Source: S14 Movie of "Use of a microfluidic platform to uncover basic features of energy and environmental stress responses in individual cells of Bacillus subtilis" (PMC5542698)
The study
The authors grow B. subtilis in microfluidic side channels under constant medium flow, switch to medium containing a stressor, and follow single-cell lineages for many generations to characterise activation of the general stress-response sigma factor, sigma B.

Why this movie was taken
Environmental stress is sensed by stressosomes containing RsbR paralogs. This strain (MTC1767) makes RsbRD but lacks RsbRA, RsbRB, RsbRC and the blue-light sensor YtvA; it also carries a flagellin mutation (hag A233V) that makes cells immotile. Ethanol (2%) is the stressor and stays in the flow after the switch; its introduction corresponds with the appearance of the "+2% ethanol" label. Greyscale is the GFP channel, showing the PrsbV-mNeonGreen reporter of sigma B activity. Five vertical channels with representative lineages are shown, mother cells toward the bottom, feeding/waste channel toward the top. Images are 10 min apart; the printed clock (hours:minutes) runs from 00:00 to 25:40. No scale bar is given.

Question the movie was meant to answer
How does reporter signal in cells with RsbRD as their only one of these four RsbR paralogs behave over time before and after ethanol is introduced, and how does it compare between cells?

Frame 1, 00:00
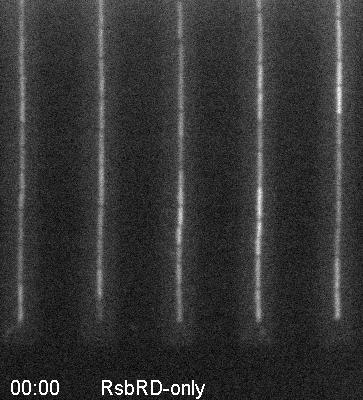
Each narrow channel holds a single file of immotile *B. subtilis*. The mother cell sits at the closed end, and growth and division push its descendants toward the feeding channel, so neighbours are close relatives. From earlier work, the anti-sigma factor RsbW holds sigma B inactive until unphosphorylated RsbV displaces it. Environmental stress makes stressosomes release RsbT, which activates the phosphatase RsbU to dephosphorylate RsbV. Sigma B then transcribes its own operon, including *rsbV*, so PrsbV-mNeonGreen reports its activity. Because the fluorescent protein is probably stable and lost mainly by dilution as cells grow, brightness reflects recent history as well as current output.

Ethanol will test how stressosomes with RsbRD as their only one of these paralogs set the size, timing and cell-to-cell uniformity of that response.

The cells have not yet met ethanol, and their reporter signal is low but visible along all five files. It is uneven: short stretches in the third, fourth and fifth files outshine their neighbours, while the mother cell of the second is dimmer than the cell above it. These differences may reflect sporadic sigma B activity inherited by sister cells, though autofluorescence could contribute to the dim baseline. One frame cannot show whether they are pulses or lasting differences.

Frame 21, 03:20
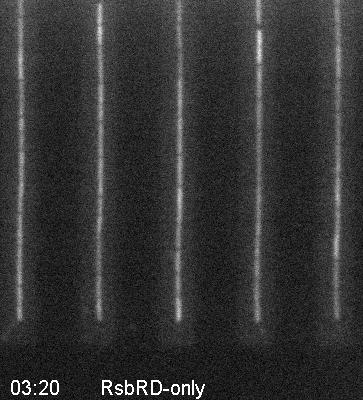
Without ethanol, sigma B activity stays low and fluctuates briefly within individual lineages, which answers the question left at 00:00: most of the brightness differences are transient. The second file's mother cell, dim at the start, brightens by 01:10, is bright at 02:10, and is back near its neighbours by 03:20. The first file's mother cell also stands out at 02:10. By 02:50 its bright stretch is roughly twice as long and fainter, as expected if growing, dividing descendants share and dilute a stable reporter after a short burst of synthesis.

Other short stretches brighten at different times and places and do not persist there, because the cells dilute the reporter and are pushed toward the feeding channel. This lack of synchrony under shared medium suggests noise inside each cell rather than a common stress. Similar isolated stretches appear before ethanol in the study's RsbU-deletion movie, so such pulses need not begin with RsbT release; chance shifts in the RsbW–RsbV balance, or the energy-stress phosphatase RsbP, could start them. The modest pulses set the baseline for judging ethanol.

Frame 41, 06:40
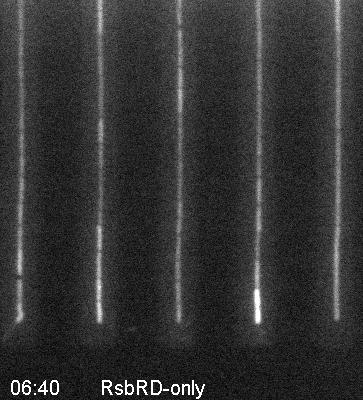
Without ethanol, single cells still fire isolated sigma B pulses, and some are strong. The third file's mother cell flares from 03:30 and is very bright by 03:50, but it does not dilute its reporter: it barely elongates for almost an hour, stays bright to 04:20, and is gone at 04:30, with dim neighbours occupying the closed end. The cell was therefore lost, not switched off. Probably it was damaged, and stress or failing energy supply triggered sigma B. Little stands out around 05:00–05:30. At 06:10 the mother-end cells of the second and fourth files are bright.

Those two then diverge. In the second file the bright stretch lengthens about 2.7-fold by 06:40 and fades, which fits growth and division diluting a stable reporter with a doubling time a little over 20 minutes. The fourth file's mother cell roughly doubles in length yet brightens, so its reporter synthesis must outpace dilution.

The sharp brightness step to the adjacent cell suggests activation within one cell. Probably a chance rise in free RsbV releases sigma B, which amplifies itself through its own operon until RsbW recaptures it.

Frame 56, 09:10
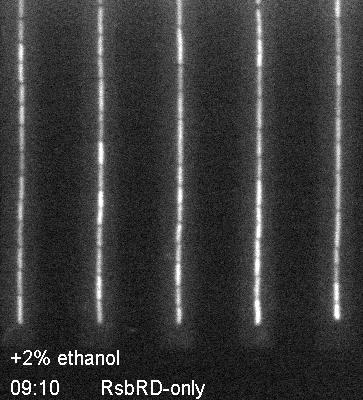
Whole lineages now activate sigma B together, replacing isolated pulses with a shared response. At 08:40 all five files are dim; by 09:10, within ten minutes of the ethanol label appearing, PrsbV-mNeonGreen is brighter along every file. This synchrony fits RsbRD stressosomes releasing RsbT in all cells. Elongation has fallen from about 35% to 6% per ten minutes, so slower dilution adds to the rise, but the strongest cells, such as the fifth file's mother cell and short stretches of the second, must also make more reporter. Adjacent cells differ, so shared stress does not erase individual variation.

Before the switch, the fourth file's pulse ended. Its bright stretch lengthened about threefold from 06:40 to 07:20 without fading, so synthesis continued. It fades from 07:30 at about the rate growth dilutes it and is close to the other files by 08:40.

Cells are also lost at two closed ends. In the first file a bent, bright end cell disappears by 07:10. In the second, about a fifth of the visible file goes dark at 07:50, leaving a faint remnant that suggests lysis, and neighbours refill the space by 09:00. The present end cells there are therefore not the original mothers.

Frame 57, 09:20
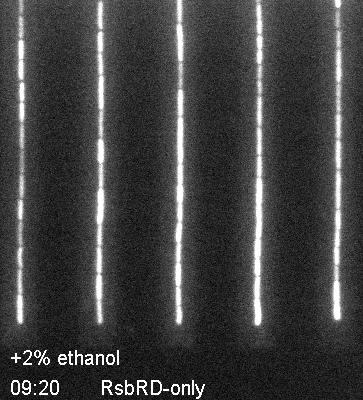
Reporter synthesis now drives the rise in every lineage: PrsbV-mNeonGreen brightens along all five files within ten minutes, so the shared response is still building. The cells have meanwhile almost stopped elongating: recognisable patterns move outward by only about 1% of their distance from the closed end, whereas the earlier 23-minute doubling time would carry them about 35% farther. Ethanol may slow growth by disturbing membranes and metabolism. However, the same 2% ethanol causes no such arrest in the study's RsbRA-only, RsbRC-only or RsbU-deletion movies, although wild type shows one. Something about this switch, perhaps a sharper onset or a brief flow interruption, may therefore contribute to the arrest and perhaps to the burst.

Slower dilution helps cells retain reporter, but a gain this large in nearly constant cell volume requires new or newly maturing fluorescent protein. Sustained RsbT release, with sigma B amplifying its own operon, would supply it.

Cells still differ in how far they have responded. Parts of the first file and one short stretch in the third lag behind bright neighbours, while the fourth and fifth files' mother cells remain strong. Display saturation hides differences among the brightest cells.

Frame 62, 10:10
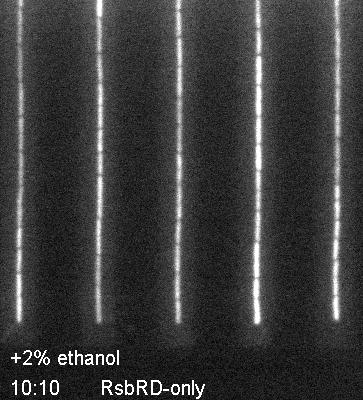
The cells have passed the peak of their first sigma B response and are adapting, although ethanol is still flowing. PrsbV-mNeonGreen peaks at about 09:30 in all five files, once the glow beyond the saturated cores is considered, then fades. The first fall is smaller than growth alone would cause, so synthesis tapers over ten minutes or more instead of stopping at once.

Growth also recovers. Cells move about 15% farther from the closed end by 09:30, then about 27–30% farther every ten minutes, a doubling time near 27 minutes. The near-arrest therefore lasted only about 20–30 minutes. Growth since 09:40 dilutes old reporter roughly twofold, so much of the fading needs no protein breakdown, but new synthesis must have fallen sharply. Probably RsbX, the phosphatase that resets stressosomes so that they can recapture RsbT (PMC9765535), acts here, while RsbW rephosphorylates RsbV and holds sigma B again.

Cells shut off unevenly: the fourth file and the mother ends of the first and fifth stay brighter than the mother ends of the second and third. Those differences could reflect either larger peaks or longer synthesis.

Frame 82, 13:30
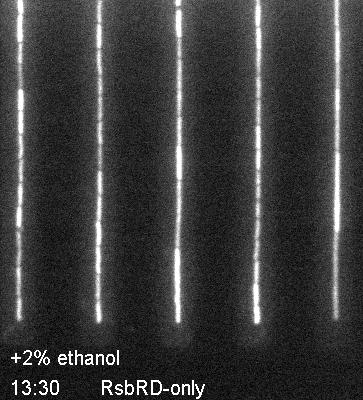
The first shared response gives way to repeated, unsynchronised sigma B pulses, despite constant ethanol. All files are fairly dim by 10:40, except near the closed ends of the second and fourth. Cells then flare separately: one far out in the fourth file very strongly at 11:00–11:10, single stretches in the first from 11:00, two stretches in the fifth by 11:20, the first file's mother end by 12:10, the second's by 12:40. The third file stays mostly dim until about 12:20, then brightens strongly at its mother end by 13:30. The first file's flared cells vanish at 12:40 and leave a brief gap, so that pulse ends by cell loss or displacement. Pulses look more frequent and stronger than before ethanol, so the adaptation after the first peak is incomplete.

Growth continues, with a doubling time near 30 minutes. The fifth file's bright stretch stays bright while doubling in length from 13:00 to 13:30, suggesting continued synthesis. Probably RsbRD stressosomes keep leaking RsbT, leaving cells near threshold, where chance shifts trigger feedback bursts; in other work, constitutively active RsbT–RsbU reproduced such pulsing (PMC9765535). Wild-type cells instead give one transient, synchronous response to 2% ethanol, as in the study's wild-type movie.

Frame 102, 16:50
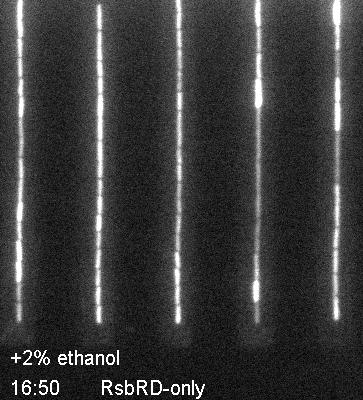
Nearly eight hours into constant ethanol, the cells neither settle back to quiet nor fire together; each lineage keeps producing its own sigma B pulses. The second file's mother end brightens by 14:40, while the fifth's stays dim until about 16:20. The third file's bright mother-end stretch doubles in length by 14:00 without fading, so its cells are still making reporter.

The fourth file best shows that the trigger lies within single cells. Its end cell fades and disappears between 15:40 and 16:00, probably by lysis, and dim relatives refill the space by 16:20. That dim lineage doubles in length by 16:50, yet one short stretch inside it has flared while the adjacent end cell stays dim. This lineage falls so low that any RsbT leak cannot by itself hold sigma B on; ethanol probably makes the stochastic switch more likely.

The first file also loses end cells at 14:50 and refills by 15:10, so its mother has been replaced. In the third file, cells crowd side by side until 14:30, then a gap about one cell long opens at the same place and moves outward without lengthening. The crowded file probably slid apart or shed a cell there, rather than simply losing one by lysis.

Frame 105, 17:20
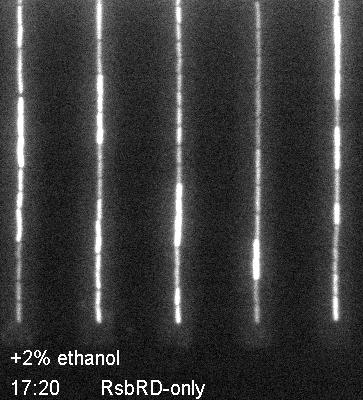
Different cells in constant ethanol are turning sigma B on and off at once, and growth rate does not explain the contrast. In the fourth file, the flared stretch and the dim end cell beside it each roughly double in length by 17:20, a doubling time near 30 minutes. The flared cells nevertheless stay bright, so they must still be making reporter rather than just diluting it more slowly than their neighbour. Display saturation hides whether they are still gaining.

The first file's mother end does the opposite: it doubles in length and dims, as expected if sigma B there is mostly off. Farther out in that file, and in the second and third files, stretches brighten even as they grow about twofold. These stretches are probably clusters of sisters inheriting, or successively entering, an active state. Self-amplification through the sigma B operon could sustain it for about one generation until RsbW regains control.

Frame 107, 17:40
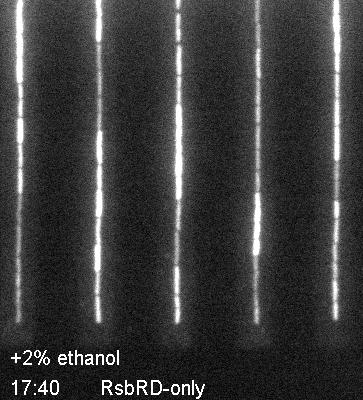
Sigma B remains pulsatile, and short stretches keep switching on inside lineages that were quiet minutes earlier. In the fifth file, one brightens to stand out sharply from its neighbours, in a region that was dim at 17:20. In the second, a stretch near the closed end becomes brighter than the cells on either side. Farther out in the fifth, a previously bright stretch fades slightly as it lengthens.

The fourth file strengthens my growth argument. Its flared stretch and dim end lineage each lengthen about 1.6-fold in 20 minutes, a doubling time near 30 minutes. The flared descendants stay bright through this dilution, so the active state has probably outlasted a generation; display saturation hides whether synthesis is waning. The third file's bright stretch similarly lengthens about 1.5-fold, while the first's mother end grows at a similar rate but stays dim. Inherited sigma B and RsbV may prolong activity among sisters, whereas dim lineages probably keep sigma B bound by RsbW.

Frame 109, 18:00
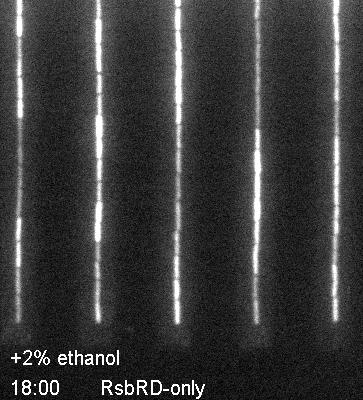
Two lineages that had stayed quiet are now entering the active state, one cluster of cells at a time. In the first file, part of the dim mother-end lineage starts to brighten by 17:50 and stands out between dim cells on both sides by 18:00. In the fourth, the outer part of the dim end lineage switches on while its closed-end relatives stay dim. Close relatives thus part ways, so quiescence is not fixed by descent. Contact with the flared neighbour is unlikely to be the cause, because the first file's burst arises between dim cells.

Growth continues at a doubling time near 30 minutes, carrying boundaries about 1.6-fold farther out. The second file's mother end dims, as dilution predicts, whereas the third's and fifth's stay bright and must still make reporter. The fifth file's sharp stretch from 17:40 now blends with its neighbours, suggesting a briefer burst than the fourth file's. Pulse duration therefore varies, probably with how soon RsbW recaptures sigma B.

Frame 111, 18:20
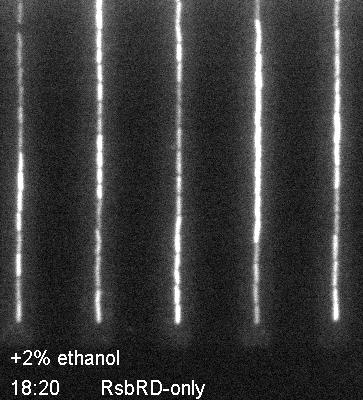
Sigma B now splits the fourth file's end lineage sharply. The cells that began switching on by 18:00 brighten until they merge with the older flare, while their closed-end relatives stay dim. Both groups lengthen about 1.6-fold, so the new members must make reporter faster than growth dilutes it. The boundary moves outward only as fast as growth carries it. Activity is therefore not spreading to the next cell, which supports my view that each switch starts within a cell and is then shared among its descendants.

The first file repeats this pattern: its 18:00 burst stays bright while lengthening about 1.6-fold, and a second short stretch flares in the dim lineage beneath it. The second file's mother end holds a steady, moderate signal through this growth, so it makes reporter about as fast as it is diluted, whereas its farther bright stretch lengthens about 1.6-fold and fades slightly, suggesting waning synthesis. Quiet cells thus remain able to fire, probably when persistent RsbT leakage and chance push RsbV high enough to free sigma B from RsbW.

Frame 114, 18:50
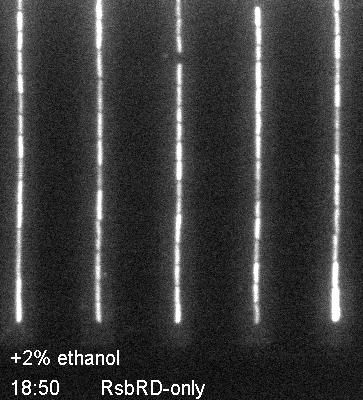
Sigma B is rising and falling at once in different lineages, and the sharpest new activation is at the fifth file's closed end. There the mother-end stretch brightens from 18:30, becomes the strongest in view by 18:40–18:50, and keeps that level while growth carries its cells about 1.6-fold farther out. Its cells must therefore make reporter well above the rate of dilution, probably because self-amplification through the sigma B operon has taken hold.

The fourth file's long flare is waning: as growth roughly doubles distances from the closed end, its cells become dimmer and uneven, as expected once synthesis slows. Within its formerly dim end lineage, separate short stretches brighten while the end cell stays dimmer. In the first file, the inner half of the quiet mother-end lineage switches on but the outer half lags. The second file's mother end stays moderate and nearly constant, so sigma B there is neither fully off nor bursting.

Between 18:40 and 18:50, a short dark gap opens far out in the third file, perhaps a lysed cell or a break between cells.

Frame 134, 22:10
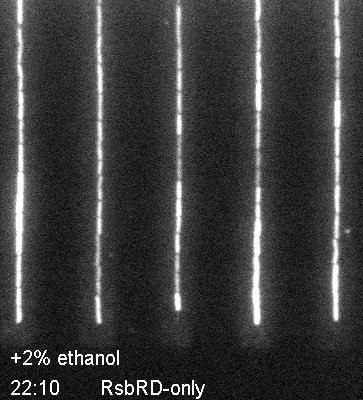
The cells continue unsynchronised sigma B pulses about thirteen hours into ethanol, with no sign of settling. The fourth file's end lineage, so long a source of quiet cells, brightens at its closed end by 20:00–20:30. Its bright stretch lengthens about twofold from 21:40 to 22:10 without fading, so reporter synthesis matches or exceeds dilution. Quiescence there was therefore a reversible state, probably RsbW holding sigma B until leaked RsbT tipped the balance.

The first file's inner lineage is dimmer at 21:00 and flares strongly by 21:40. Growth then carries the flare's outer edge twofold farther out, while the cells nearest the closed end stay dimmer. The fifth's strong pulse wanes by 20:30, then its mother end brightens again moderately. The second's inner lineage stays comparatively dim until its end cell rises at 22:10, so pulse timing differs greatly between lineages.

By 22:10 the third file's fluorescent end lies slightly outward of the closed end, with a faint trace beneath, suggesting that its end cell lysed or that the file shifted.

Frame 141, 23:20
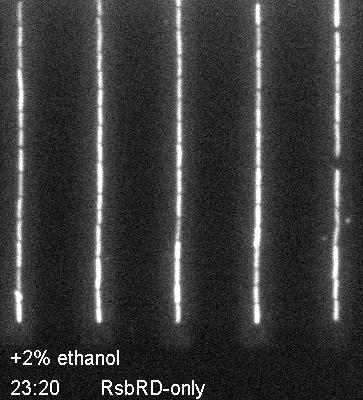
Fourteen hours into ethanol, the cells still pulse sigma B out of step, and the second file now takes its turn. The inner half of its quiet lineage switches on by 22:40, while its outer relatives stay dim and are pushed toward the feeding channel. The active cells then expand about twofold by 23:10 yet remain bright, so reporter synthesis keeps up with dilution at a doubling time near 30 minutes. Shared ancestry again did not fix the timing, probably because RsbW lost hold of sigma B in some cells first.

The first file's strong flare stays bright as growth carries it out of view; its successors are dimmer, except at the mother end. The fourth file's long flare becomes weaker and uneven as synthesis wanes.

The third file's cells reoccupy the closed end by 23:00, which fits space left by a lost or displaced cell. A gap about one cell long opens in the fifth by 23:10 and moves outward without lengthening, perhaps after lysis.

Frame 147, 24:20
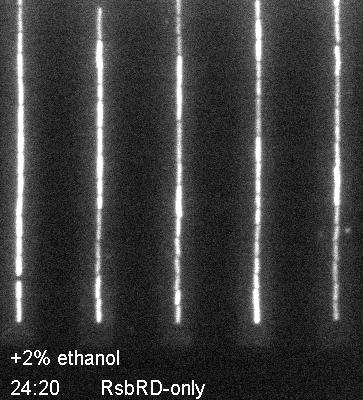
Fifteen hours into ethanol, the cells still pulse sigma B independently, and the pulses differ widely in duration. The first file shows the broadest activation: its mother-end flare is joined by dimmer relatives above it by 23:40, and together they expand into a long bright stretch by 24:20. In the second file, a bright stretch lengthens about 3.5-fold in the hour and stays bright, so its cells have probably kept making reporter for nearly two generations, though display saturation may hide some decline. From 23:50 the cells beneath it dim as they grow, except near the closed end, so RsbW has probably recaptured sigma B in one branch only.

The third file's flare breaks into bright and dim clusters, and the fifth's inner lineage fades, while the fourth's closed end stays bright.

In the first file, cells crowd side by side at the closed end until 23:30; a gap then opens there at 23:40, closes by 24:10 and reappears narrowly. Crowded cells can thus slide apart and rejoin, so some earlier gaps may not have been lysis.

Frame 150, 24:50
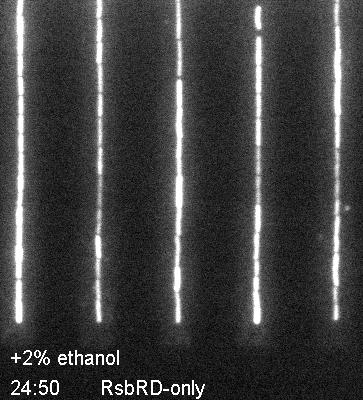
Sigma B keeps switching on inside quiet lineages, starting from single cells. In the fifth file, where the closed-end lineage is dim at 24:20, one cell just above the closed end rises by 24:40. By 24:50 it stands out together with several relatives above it, and the end cell brightens too, while the cell between them stays dimmer. Close relatives thus enter the active state within minutes of each other but not in order along the file. That file's older flare lengthens about 1.75-fold and stays bright, so its cells have kept making reporter through most of a generation.

The second file's moderately bright closed-end lineage splits: its outer descendants brighten, while those nearest the closed end fade slightly as they grow. Sisters can therefore leave the active state at different times, probably because RsbW recaptures sigma B in some first. The first file's mother end brightens further.

Boundaries in the third, fourth and fifth files move outward 1.7- to 1.8-fold, a doubling time near 35–40 minutes, slightly slower than before. Slower dilution may help cells hold reporter, but cannot explain neighbours diverging within one file.

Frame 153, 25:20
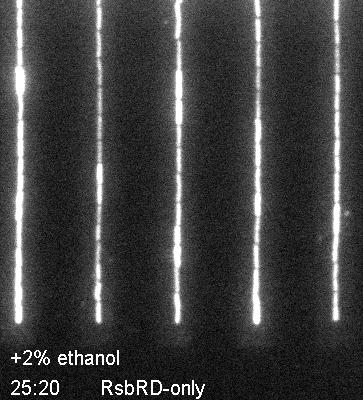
The cells still fire sigma B pulses independently, and the first file shows that even an active lineage has more output to give. A short stretch midway along it stands out from 25:10 and outshines its already bright neighbours at 25:20, although growth lengthens it about 1.2-fold every ten minutes. Its glow widens past the display's saturation limit, so the gain is real. Probably one cell, or a pair of sisters, reached strong self-amplification through the sigma B operon.

The fifth file's newly flared stretch lengthens about 1.75-fold and stays bright, as do short flares in the second and third, so their cells are still making reporter. The second file's closed-end cells, fading at 24:50, brighten again, so leaving the active state may be brief. The third file's end cells become modestly brighter than the relatives just above them.

Doubling times stay near 35–40 minutes in these files, so dilution does not set these contrasts.

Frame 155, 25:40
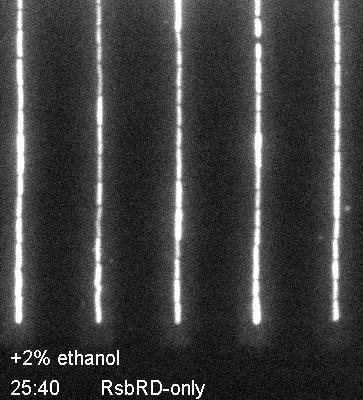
After more than 16 hours in ethanol, the cells still start and end sigma B pulses independently. In the fourth file, a short stretch becomes stronger than its neighbours while lengthening about 1.45-fold, so its reporter synthesis outpaces dilution. In the fifth, a small cluster just above the closed end rises, and the flare beyond it stays bright while growing similarly. Growth carries the first file's strongest flare out of view before its decline can be seen. Doubling times remain near 35–40 minutes.

A gap far out in the fourth file opens in a dim stretch by 25:30. The one at 25:40 lies between brighter cells closer in, so it is probably a separate break; neither shows lysis.

Overall, RsbRD-only cells are quiet with sporadic pulses before ethanol, respond together at first, then pulse repeatedly and out of step. Probably persistent RsbT release holds cells near threshold, while RsbW–RsbV fluctuations set individual timing; the reporter does not show these partners directly.

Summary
In these cells RsbW holds sigma B inactive until unphosphorylated RsbV displaces it. Stress makes RsbRD stressosomes release RsbT, which activates RsbU to dephosphorylate RsbV. Sigma B then amplifies its own operon, and PrsbV-mNeonGreen reports that output until growth dilutes it.

Before ethanol, the cells are mostly quiet, with isolated pulses (02:10, 03:50, 06:10). Most fade by dilution at a doubling time near 23 minutes, but the third file's strong flare ends at 04:30 when its non-growing cell is lost. By 09:10, ten minutes after the ethanol label appears, reporter rises along all five files while elongation nearly stops (09:20). Reporter peaks near 09:30, growth resumes, and reporter fades (10:10–10:40), so the first response partly adapts.

From about 11:00 to 25:40, despite constant ethanol, lineages fire repeated pulses out of step. Many flares stay bright while lengthening about twofold, so cells keep making reporter, whereas dim relatives grow similarly. Persistent RsbT release probably keeps cells near threshold and RsbW–RsbV fluctuations set individual timing; neither is seen directly. Closed-end cells are lost and replaced in several files, so end cells are not always the original mothers.

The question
Reporter in RsbRD-only cells is low before ethanol, with sporadic single-lineage pulses (00:00–08:40). After the switch it rises in every lineage together (09:10–09:30), falls partway (10:10–10:40), then pulses repeatedly and asynchronously for the rest of the movie. Cells differ in peak, duration and timing: at 17:40 the fourth file's flare adjoins a dim end lineage, and the first file's mother end is dim while other files are bright.

The movie answers the question clearly in qualitative terms, but display saturation hides peak heights and five lineages are few. In the study's companion 2% ethanol movies, wild-type and RsbRA-only cells give one shared pulse, RsbRC-only cells rise more slowly and stay active, and RsbU-deletion cells show no burst. The repeated pulsing agrees with later work on the same strain, but that work did not reproduce the initial spike (PMC9765535).

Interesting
1. Activity drifts upward. The share of file length that is dim falls from about a third at 10:00–12:00 to under a tenth at 19:00–23:00 and about a twentieth at 24:00–25:40. RsbU-deletion and RsbRA-only movies show no such steady rise, and later work reports a modest increase in RsbRD-only cells (PMC9765535). Growth slowing from about 27 to 36 minutes per doubling explains only part. Confidence is moderate. Test with unsaturated promoter activity corrected for growth.

2. The active state can outlast a generation, yet sisters leave it separately (fourth file, 16:50–18:20; second file, 23:40–24:50). Inherited sigma B and RsbV may give a short memory. Confidence is moderate. Test sister correlations, and repeat with the sigma B operon under a promoter sigma B does not control.

3. Growth nearly stops from 09:00 to 09:20, as the shared burst begins. Wild type also pauses, but RsbRA-only, RsbRC-only and RsbU-deletion cells in 2% ethanol do not, and RsbRA-only cells still pulse. The pause is therefore not a general effect of this ethanol dose, and a disturbance at the switch, such as interrupted flow, may have sharpened the first burst. Confidence is high for the pause, low for its cause. Test a mock switch to ethanol-free medium, with a dye marking medium arrival.

